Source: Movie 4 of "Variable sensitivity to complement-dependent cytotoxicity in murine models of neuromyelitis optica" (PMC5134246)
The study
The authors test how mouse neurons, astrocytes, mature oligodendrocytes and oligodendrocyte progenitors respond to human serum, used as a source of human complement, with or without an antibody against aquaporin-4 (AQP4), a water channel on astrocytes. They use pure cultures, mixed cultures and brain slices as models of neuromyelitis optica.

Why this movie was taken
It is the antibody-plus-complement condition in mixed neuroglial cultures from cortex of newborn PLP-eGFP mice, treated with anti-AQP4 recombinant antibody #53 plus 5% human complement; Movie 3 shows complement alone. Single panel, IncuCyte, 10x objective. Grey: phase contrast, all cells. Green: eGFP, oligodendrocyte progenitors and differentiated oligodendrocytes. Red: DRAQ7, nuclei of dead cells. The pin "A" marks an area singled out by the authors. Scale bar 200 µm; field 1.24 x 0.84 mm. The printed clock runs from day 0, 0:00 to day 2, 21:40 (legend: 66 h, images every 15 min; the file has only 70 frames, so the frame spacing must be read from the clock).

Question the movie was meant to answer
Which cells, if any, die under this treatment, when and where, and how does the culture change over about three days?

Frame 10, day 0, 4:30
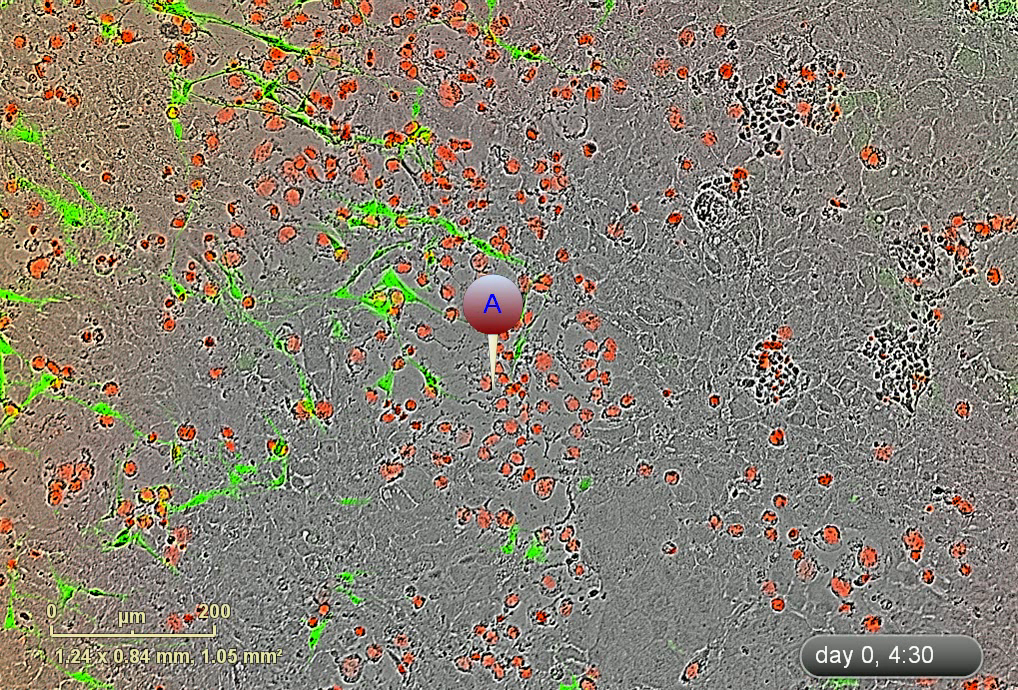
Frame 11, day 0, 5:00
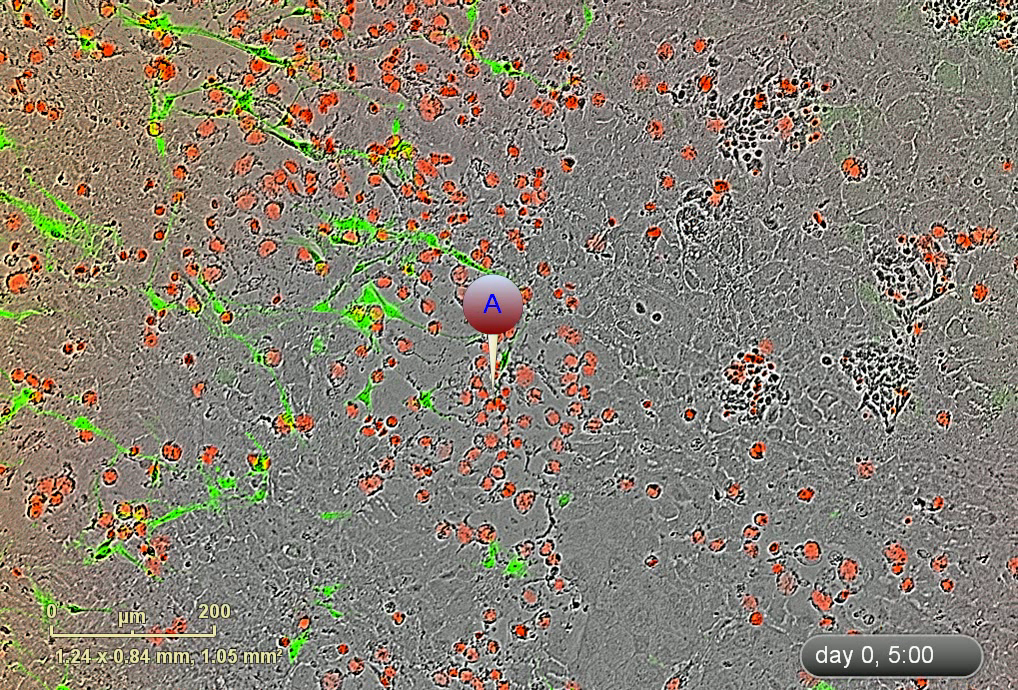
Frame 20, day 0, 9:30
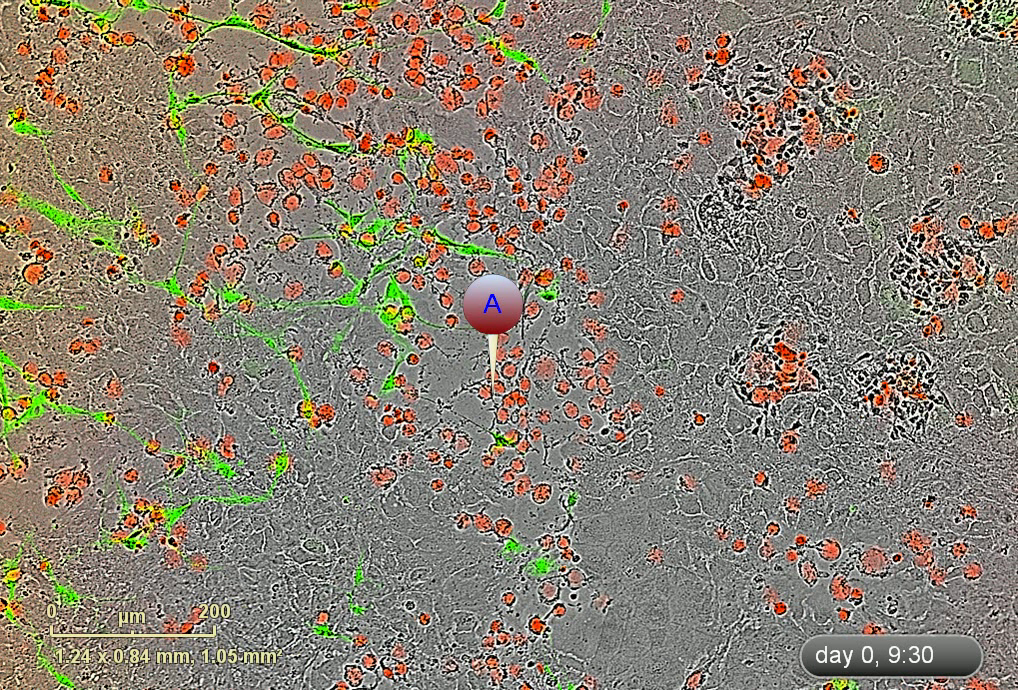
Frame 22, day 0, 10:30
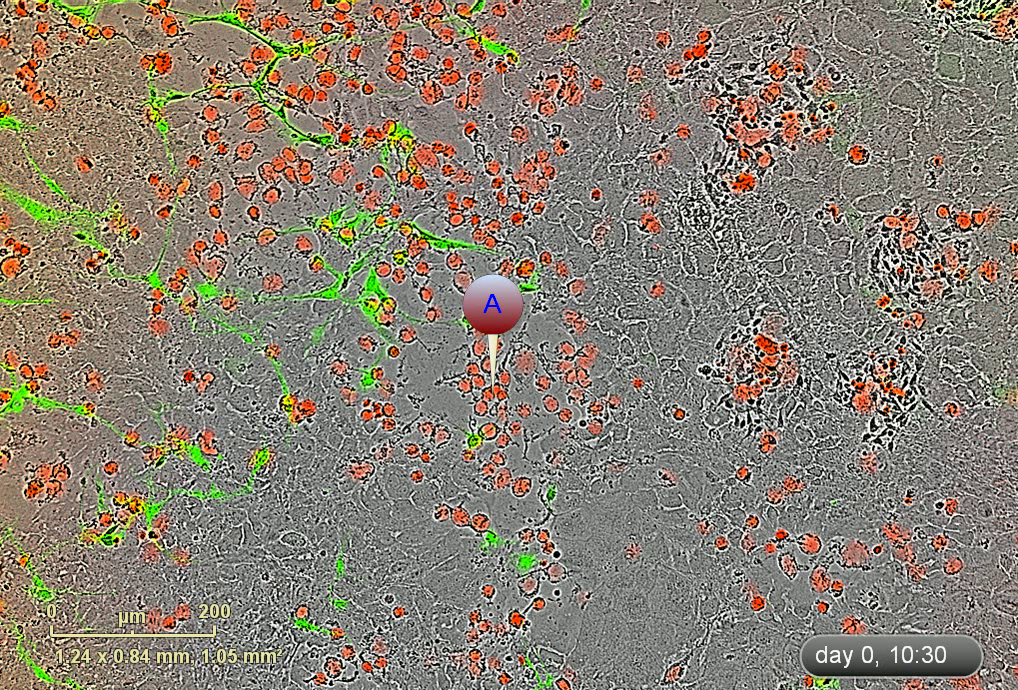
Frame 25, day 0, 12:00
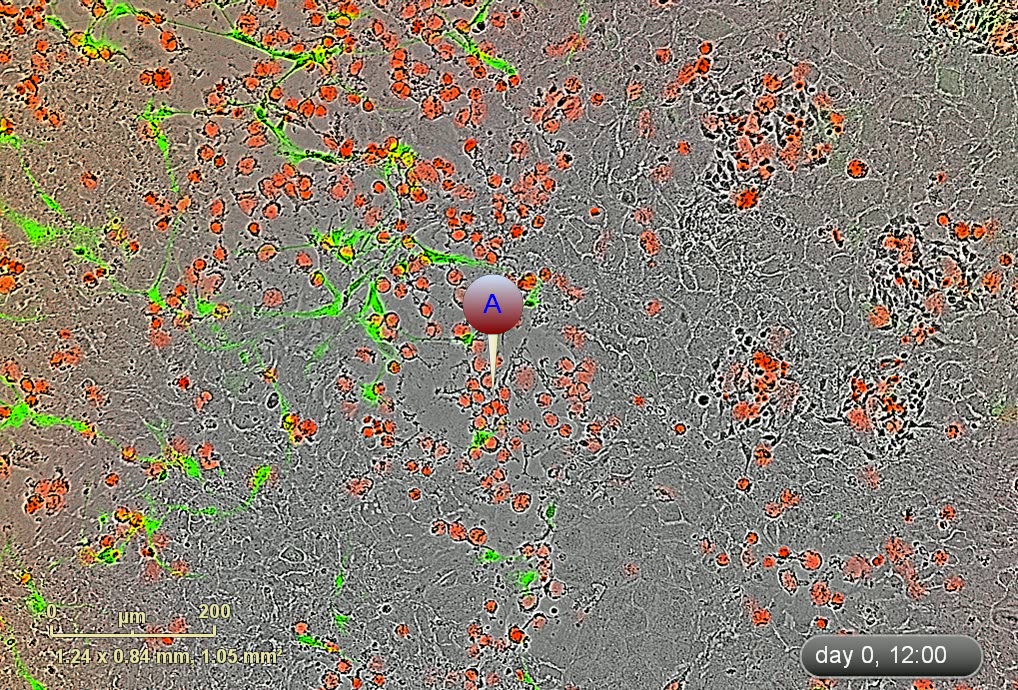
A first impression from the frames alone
Small unlabelled cells gather into clumps within about an hour of the attack, then form rosettes around DRAQ7-positive cores. Seen: one or two small granular patches at 0:00 and 0:30 are joined or outgrown by several clumps of small phase-dark cells by 1:30. DRAQ7 then builds up in the clumps over the next hours, and slender dye-excluding cells fan out around labelled centres by about 13:30 to 16:30. Inference: gathering this early, while most members still exclude the dye, could be microglial recruitment by complement fragments such as C5a or by ATP from lysed cells. Neurons could instead be pulled into clumps as the astrocyte layer beneath loses adhesion. The clumps form where flat-bed lysis is sparse, so they are not simply piles of lysed carpet. The background does not mention them.

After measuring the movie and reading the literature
Small-cell clumps appear suddenly, probably in place
In one field under antibody and complement attack, three patches of small, mostly dye-excluding cells became visible within about an hour with no sign that cells streamed in, and the paper itself marks one of these patches as neurons.

What cannot be tested comes first. No marker identifies the small cells here, there is no untreated or antibody-alone movie, and all events come from one field. A blind texture map of the field did not predict where dark cells would appear. Cause and identity are therefore inference.

The sudden appearance is seen. After correction for stage shifts, three patches become visible: middle and right edge between 0:30 and 1:00, and an extension of the upper clump by 1:30. Dark-cell counts step from 3 to 15, 0 to 8 and 2 to 12 within one 30-minute interval. The third coincides with a sharper frame, and the second partly reverses next frame, so the middle clump is the firmest case. Its contrast rises locally and persists. But three clumps already existed at 0:00, and the dead core with a dye-excluding surround is clear in only one of four.

The proposed recruitment is not supported. In three of three patches the surrounding rings did not lose enough cells to supply the gain. In the two patches where the test works, the sheet 91 um away did not move inward, although a planted contraction was detected. Closer in, that control failed, so local pulling together remains open. The sites had somewhat finer texture beforehand: three of three in frame 1, two of three in frame 2. I infer, at about even odds, that small cells sat there already and became visible as they rounded up or as astrocytes lysed or tore.

In Movie 3, complement alone, a large clump is present from 0:00 and turns dye-positive by 3-7 h. Elsewhere small groups enlarge slowly, from about 17 dye-excluding dark cells at 3:00 to 67 at 67 h. I saw no abrupt clump in the regions followed at 15-minute spacing during the first hours. Clumps thus do not need the antibody; whether abruptness does is untested with one field each.

The paper's Fig. 4a appears to show this field at 4 h, with a neuron arrow into the middle clump. Fig. 2a and the PBS panel of Fig. S2 show similar groups without attack. Fig. S5 neurons are spread, not clumped, so the neuronal label rests on the authors' morphology. Nearest in print is PMC6198534, where neurons beside lysed astrocytes change before dye enters. What remains new is small: whole groups appearing abruptly. Neuronal and microglial reporters, 5-minute focal stacks and untreated wells would settle it.

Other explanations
(1) Microglial recruitment by C5a/ATP, early phase: 0.1. For: early, dye-excluding, later slender and mobile. Against: rings not depleted in 3 of 3 patches; three clumps already present at 0:00; a similar group in a PBS panel (Fig. S2). No microglial marker was used; later recruitment (5-17 h) untested. (2) Neurons pulled together as the sheet loses adhesion: 0.2. For: retracted hole edges; local contraction within about 60 um untested. Against: no inward movement at 91 um in 2 of 2 testable patches. (3) Focus or contrast change as sole cause: 0.1. For: frame 4 sharper everywhere; right-half dark count rises generally. Against: the middle clump rises locally at frame 3 and persists. (4) Collapsed astrocytes: 0.05. Against: many small separate cells, dye-excluding for hours, unlike the large dim dead astrocytes of Fig. 4a. Remaining 0.05: other.

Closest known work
PMC5134246 (opened): same clumps in Fig. 4a, one arrowed as neurons; timing of appearance absent. Nearest in print: PMC6198534 (passages opened): rat astrocyte-neuron co-culture, same antibody plus complement, live phase imaging; neurons beside astrocytes are injured before dye uptake. Same: early, dye-negative change. Differs: no clumps in those passages, and astrocytes were plated onto neurons. What is left as new: abrupt appearance of whole groups, in one field. PMC3222678 (passages opened): neurons cluster by migration over about 15 h without attack; slower. PMC7933531 and PMC10069075 (search hits only, not opened): microglia in neuromyelitis optica.

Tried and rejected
Total clump area by smoothed density: inflated by sharpness in frame 4 and by later merging. The same threshold fails on Movie 3, whose clumps are plain to the eye, so areas were not compared. Blind texture prediction: not significant in the right half or left (rho -0.08, p=0.39 and 0.41). Tile matching at 50 px: its planted control failed at the middle site and few tiles were valid elsewhere. Movie 3 dark-cell counts vary with sharpness and fall as cells turn red; its upper-left rise is supported by eye.

